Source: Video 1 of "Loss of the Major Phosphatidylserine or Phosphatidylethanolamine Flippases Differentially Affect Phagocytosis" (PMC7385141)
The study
The authors film early C. elegans embryos to test how flippases, which keep phosphatidylserine (PtdSer) or phosphatidylethanolamine on the inner side of the plasma membrane, affect the uptake of cell debris and a cell corpse by embryonic cells. One type of debris is the midbody remnant, left over after a cell division.

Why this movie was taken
It shows a tat-1 mutant (allele kr15 in the matching figure), which lacks the major PtdSer flippase and exposes PtdSer on cell surfaces. NMY-2::GFP (non-muscle myosin, yellow) labels midbody remnants; LifeAct::RFP (cyan) labels F-actin. Left panel: both markers; right panel: the cyan channel alone. The arrowhead marks the P0 midbody remnant, from the first division of the zygote. Wide-field fluorescence, 3 planes projected, 1.2 µm apart. Stacks were taken every 20 or 60 s (which one is not stated for this movie); no clock is printed. 27 frames, played at 5 per second. Scale bar 10 µm.

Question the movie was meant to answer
When PtdSer asymmetry is lost, where is F-actin found relative to the P0 midbody remnant over time, and what happens to the remnant?

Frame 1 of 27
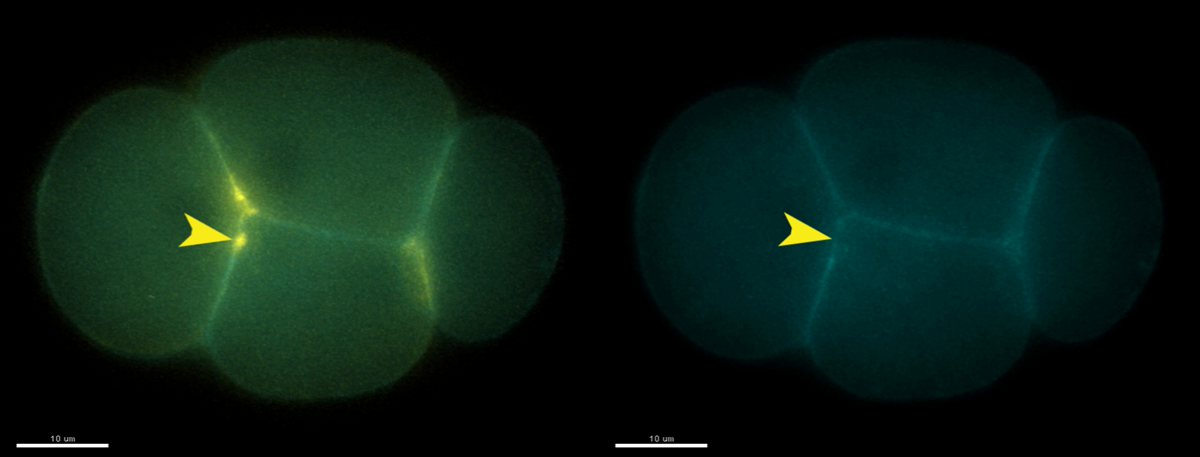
This is a four-cell C. elegans embryo, and its cells must dispose of debris they made by dividing. From the layout, the small end cell is probably P2, the opposite end cell ABa, and the two between them ABp and EMS. Each cytokinesis leaves a midbody remnant, which in wild type is cut free on both sides and then engulfed [PMC5087666]; the P0 remnant normally goes to EMS alone [PMC6983721]. PtdSer exposed on the remnant helps mark it, and the engulfing cell pushes an F-actin-rich membrane cup around it. TAT-1 normally confines PtdSer to the inner leaflet. Without it, living cells also display the signal, so the movie tests whether actin still gathers at the remnant and whether uptake still proceeds.

At present the P0 remnant appears to be still at the cell surface, a compact NMY-2 focus at the ABa–EMS contact close to where ABp joins. NMY-2 also concentrates along the nearby ABa–ABp contact, probably including the AB midbody, and more diffusely between EMS and P2, which fits recent divisions of AB and P1. LifeAct shows F-actin lining the cell contacts, with only faint signal at the remnant and no clear cup. Engulfment has therefore probably not begun, although a thin cup could escape wide-field resolution.

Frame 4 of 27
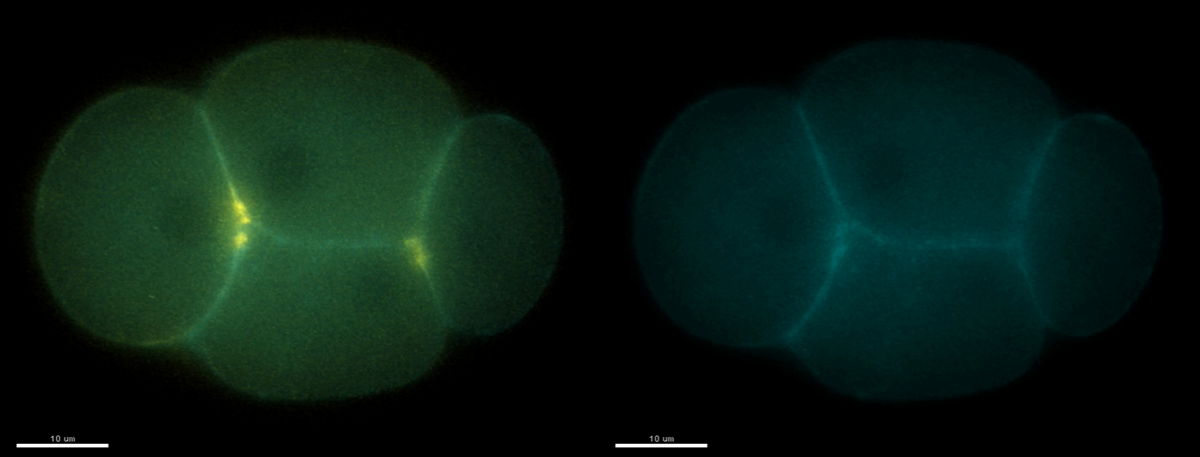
F-actin is building up around the P0 remnant, as would be expected if a neighbour were starting to push a cup around it. LifeAct was brightest just beside the remnant on the ABa–EMS contact. It then thickens and spreads toward the ABp junction, so that it now overlaps the remnant's NMY-2 focus. Actin can therefore still gather here without TAT-1. The remnant itself has hardly moved and no closed ring is resolved, so uptake is not yet shown; the blurred patch also cannot tell us whether the actin belongs to EMS or ABa.

The contacts are reshaping too: ABa bulges into EMS, and the ABp–EMS contact straightens except for a bend near ABa. Some of the LifeAct gain could reflect this cortical remodelling. Between EMS and P2, NMY-2 shortens from a streak to a compact cluster, probably as the P1 cytokinetic ring remnant condenses, and clear nuclear shadows in ABa and ABp suggest interphase.

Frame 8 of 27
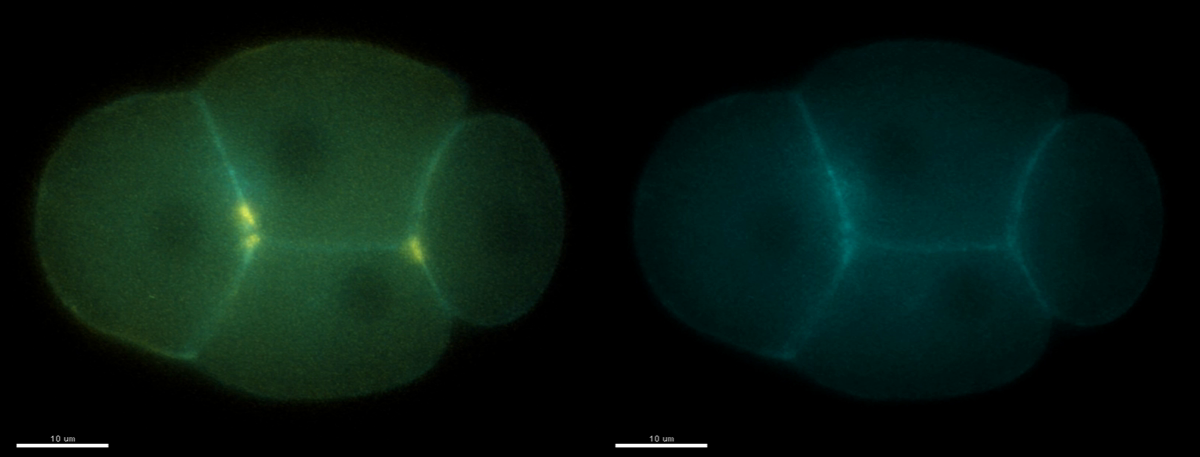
The embryo has not visibly engulfed the P0 remnant. Its NMY-2 focus stays compact and at the surface, shifting only slightly with the contact to sit almost at the ABa–ABp–EMS junction. LifeAct still touches it but forms no closed ring, so the earlier actin build-up was not clearly the start of a cup.

The clearest new F-actin appears late in the interval beside the neighbouring NMY-2 focus, probably the AB midbody. A hazy LifeAct patch spreads along the ABa–ABp contact and seems to extend into ABp. It could be a protrusion, cortical actin around the AB midbody, or a contact tilted out of focus.

Meanwhile the ABa–EMS contact flattens and the bend in the ABp–EMS contact straightens, probably as cortical tension and adhesion rebalance after division. Nuclear shadows become clearer in EMS and P2 while persisting in ABa and ABp, suggesting that all four cells are in interphase.

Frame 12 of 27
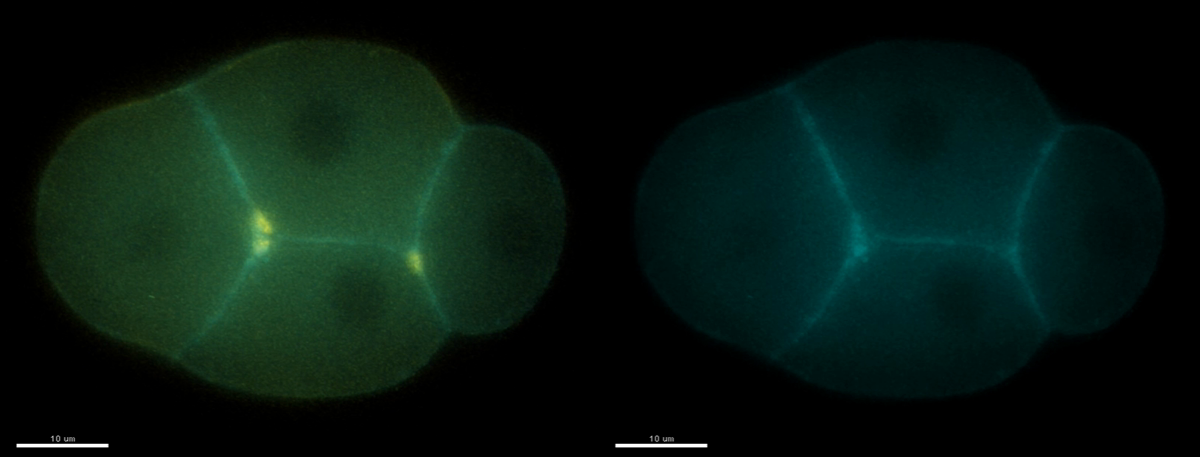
F-actin is now concentrating at the P0 remnant itself, more persuasively than in the earlier build-up. The hazy LifeAct patch in ABp fades first, so it was transient rather than a lasting protrusion. LifeAct then brightens at the ABa–ABp–EMS junction, and by the end a compact spot overlaps the remnant's NMY-2 focus. A neighbour is probably assembling actin against the remnant, as at the start of a phagocytic cup, so loss of TAT-1 has not prevented actin from gathering here. No closed ring is resolved, though, and the remnant remains at the junction, so it is not visibly internalized. Cortical actin where three cells meet could also contribute.

The remnant and the probable AB midbody move closer together as the junction reshapes, but stay distinct. ABp and EMS keep clear nuclear shadows. ABa's fades, probably because its nucleus drifts out of focus; nuclear envelope breakdown is less likely, since its sister ABp, which normally divides nearly in synchrony, still shows an intact nucleus.

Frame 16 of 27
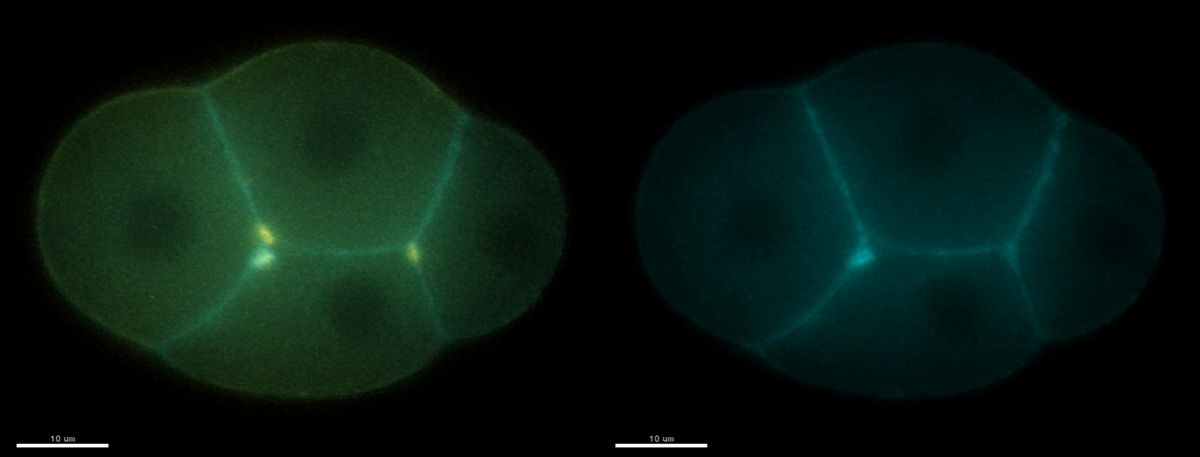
F-actin is now accumulating strongly and selectively on the P0 remnant, the best evidence so far that a neighbour is building a phagocytic cup. LifeAct stays modest at first, then rises sharply late in the interval. It is offset toward the ABa side of the remnant's NMY-2 focus before covering most of it. The adjacent, probable AB midbody and the NMY-2 focus near P2 gain no comparable actin, so a general cortical increase or simple crowding at a three-cell junction explains this less well. Exposing PtdSer on living cells has therefore not stopped cells from targeting actin to this remnant. The remnant still sits at the ABa–EMS contact and the patch is not resolved as a ring, so neither the engulfing cell nor internalization can be established.

ABa's nuclear shadow returns, supporting focus drift rather than nuclear envelope breakdown. Meanwhile ABa and P2 broaden against their neighbours and the contacts straighten, probably through continued tension and adhesion changes.

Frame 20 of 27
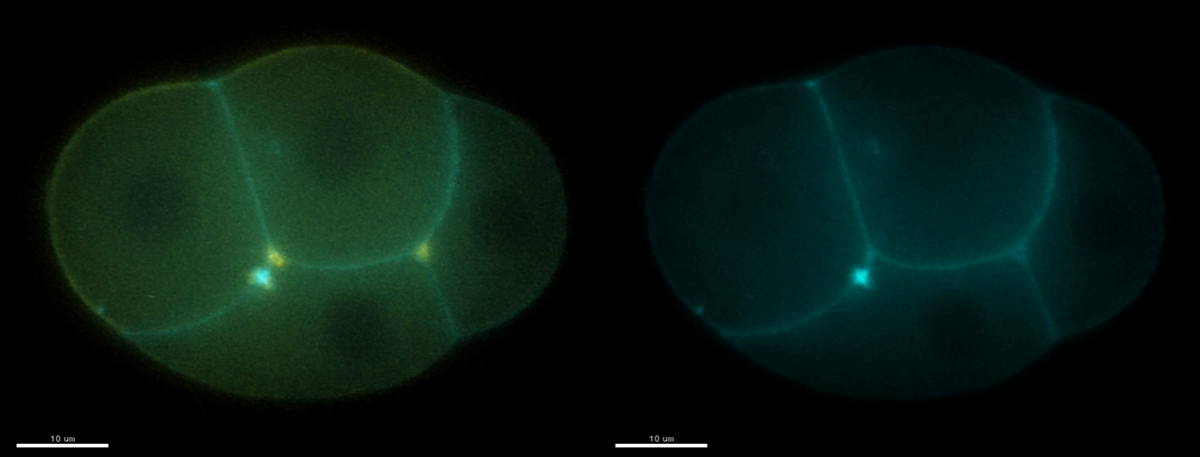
The P0 remnant is beginning to stretch across the ABa–EMS contact as actin assembly against it intensifies, so the cells on both sides are probably engaging it. LifeAct first becomes more compact, dips, then jumps to about three times the level of the cell contacts, while the contacts and the adjacent AB midbody change little. NMY-2, at first a single focus, broadens and by the end forms two lobes about 1.2 µm apart, one toward ABa and one toward EMS, with the LifeAct peak between them. Opposing cups meeting at the remnant could produce this arrangement, but a small NMY-2 ring seen edge-on, or actin within the remnant, is not excluded. The remnant is still at the contact, so internalization is not shown.

ABa and ABp now bulge into EMS, and ABp also into P2, so the contacts that had straightened become curved. The AB daughters are probably stiffening and rounding before division, although NMY-2 stays excluded from all four nuclei. A short, curved LifeAct structure appears in ABp and fades, away from the remnant; it may be a brief membrane fold or actin around a vesicle, with no visible link to remnant uptake.

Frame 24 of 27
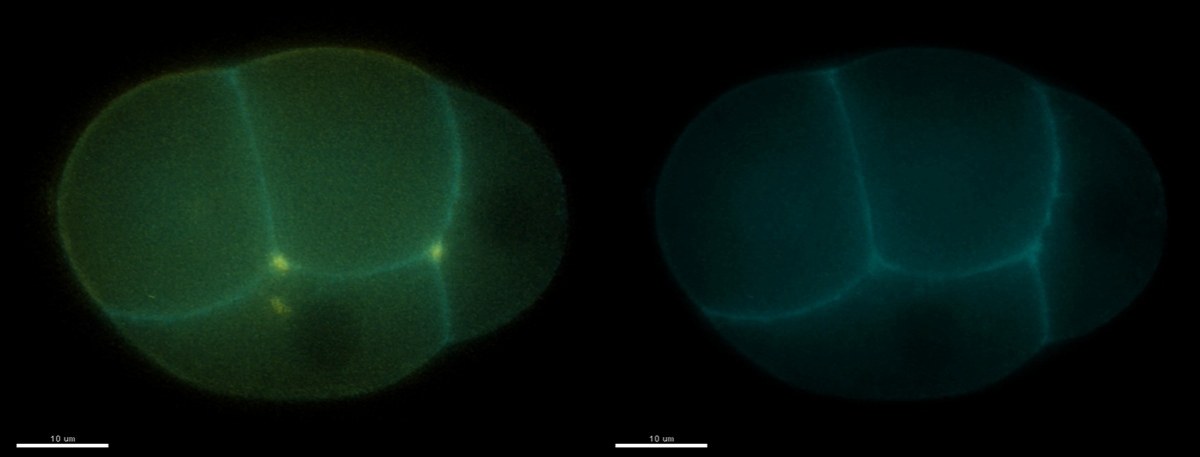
The P0 remnant has now come apart across the ABa–EMS contact, and each cell appears to have taken a piece. The NMY-2 lobes separate from about 2 to 4 to 6 µm in successive frames, while LifeAct peaks between them and then draws out into a bar across the contact. One frame later NMY-2 lies as separate fragments in ABa and EMS, and most of the actin has gone, leaving only a trace on the EMS piece. That piece then moves deeper into EMS without LifeAct. The ABa piece is reduced to at most a faint trace nearer the middle of ABa, so it probably moved quickly inward, left the focal planes, or both.

The separating lobes on either side of the contact favour opposing cups from ABa and EMS over uptake by one cell, although pulling force itself is not reported. In wild type EMS alone normally takes this remnant [PMC6983721], so loss of PtdSer asymmetry may have let ABa compete for it. The abrupt actin loss fits disassembly after phagosome sealing. The AB midbody stays at the junction.

ABa and ABp are entering mitosis. LifeAct fills their nuclear shadows first and NMY-2 only by the end, as expected if the nuclear envelope becomes leaky to the smaller protein before the larger; EMS and P2 keep their shadows.

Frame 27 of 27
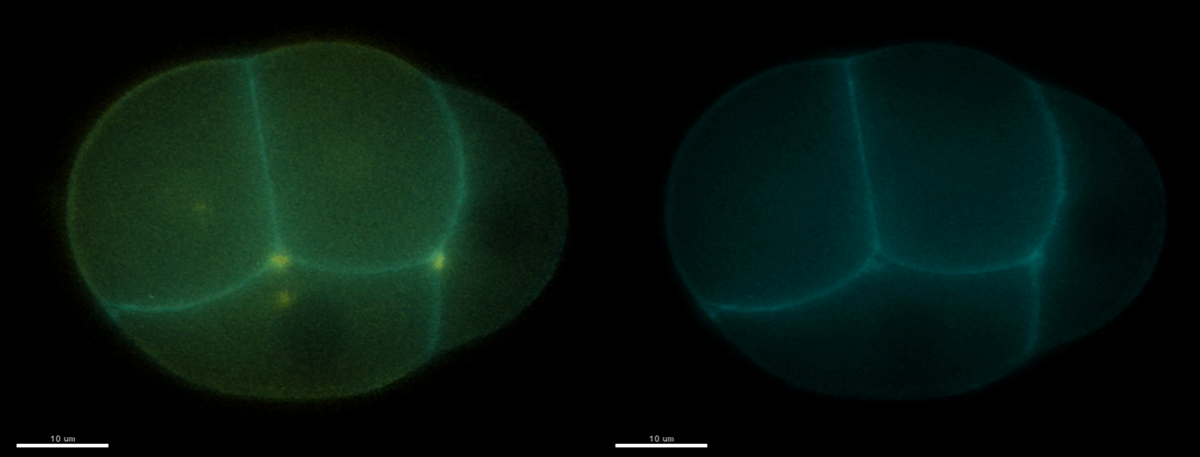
ABa now appears to hold its share of the P0 remnant deep in its cytoplasm, supporting the reading that both cells internalized pieces. A faint NMY-2 focus sharpens near ABa's centre, roughly 10 µm from the junction, probably the fragment that had left the contact. Its route was not followed. It lies in a diffuse NMY-2 haze that both AB daughters now show at mid-cell, probably their spindle regions, but ABp's haze holds no such focus, so spindle signal alone is a poorer explanation. In a second tat-1 embryo of this study, with ZEN-4 marking the remnant, a piece similarly jumped about 8 µm from the contact into ABa within 40 s. The other piece stays inside EMS between the junction and the nucleus, without clear further inward movement.

Neither fragment carries detectable LifeAct, while cortical F-actin persists at the contacts. Actin thus accompanied the splitting but did not remain on the internalized pieces, as expected once phagosomes have sealed. Inward transport would probably depend on microtubule motors, which are not labelled here. Without TAT-1, uptake was therefore not blocked, but the remnant was divided between two cells.

The AB midbody stays at the junction, and ABa and ABp still lack clear nuclear shadows while EMS and P2 keep theirs, consistent with AB-daughter mitosis.

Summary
Early C. elegans cells clear midbody remnants by pushing F-actin-rich membrane around them. In this tat-1 four-cell embryo, the P0 remnant began as a compact NMY-2 focus at the ABa–EMS contact (frame 1). LifeAct gathered nearby around frame 4 but formed no clear cup by frame 8. Actin then built up at the remnant (frames 12–16). By frame 20 it was about three times brighter than the contacts and lay between two NMY-2 lobes facing ABa and EMS. Between frames 21 and 23 the lobes moved from about 2 to 6 µm apart, as the actin peaked, stretched across the contact and collapsed. One NMY-2 fragment moved into EMS, and another was probably taken up by ABa. By frame 27 both lay away from the contact without detectable LifeAct. LifeAct, then NMY-2, had meanwhile entered the ABa and ABp nuclear regions, consistent with mitotic entry.

The film almost certainly runs at 20 s per frame, about 9 minutes in all. P1-ring condensation to loss of the AB nuclear shadows takes about 22 frames here and about 7 minutes in the study's clocked tat-5 embryo; 60 s per frame would make it 22 minutes. The remnant then split about 7 minutes into the film, in keeping with wild-type uptake 7 ± 4 minutes after the four-cell stage begins [PMC5087666].

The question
The movie answers this largely. F-actin was weak at the P0 remnant in frame 1, nearby but ambiguous in frames 4–8, concentrated on it in frames 12–20, and between and along the separating halves in frames 20–22. Only a trace remained on the EMS piece at frame 23, and none was detectable later. The remnant came apart, probably through opposing cups from ABa and EMS, and the pieces were apparently internalized. The split and the EMS piece are well supported. The ABa piece was lost from view for about a frame, but a second tat-1 embryo with another remnant marker shows the same two-cell outcome. No actin ring was resolved, and sealing was not tested directly. Wild-type P0 remnants go to EMS [PMC6983721], so a share in ABa is unusual, but this single movie cannot show that PtdSer exposure caused it.

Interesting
1. Actin gathered strongly at the P0 remnant while the adjacent, probable AB midbody gained little. That fits the wild-type schedule, in which the AB remnant is taken up only about 6 minutes after the six-cell stage [PMC5087666]. What holds the younger remnant back, late release or a late signal, is uncertain even though tat-1 cells expose PtdSer widely. Reporters for abscission and PtdSer, with later filming, could test this.

2. The remnant split as ABa bulged into EMS and shortly before AB mitosis, so rounding tension might help pull it apart. In the second tat-1 embryo, however, it had split by about 3 minutes 20 seconds, before such bulging, so tension seems unnecessary. Cutting the cortex with a laser while filming a membrane marker could separate tension from actin-driven pulling.

3. The ABa fragment reached the cell centre, whereas the EMS piece stayed nearer the junction, and the second tat-1 embryo shows the same difference. Its ABa piece covered about 8 µm in 40 s, a speed that motor transport, perhaps dynein, could explain. Why the two cells differ is unknown. Full-depth imaging with phagosome and microtubule markers, plus acute dynein inhibition, could decide.

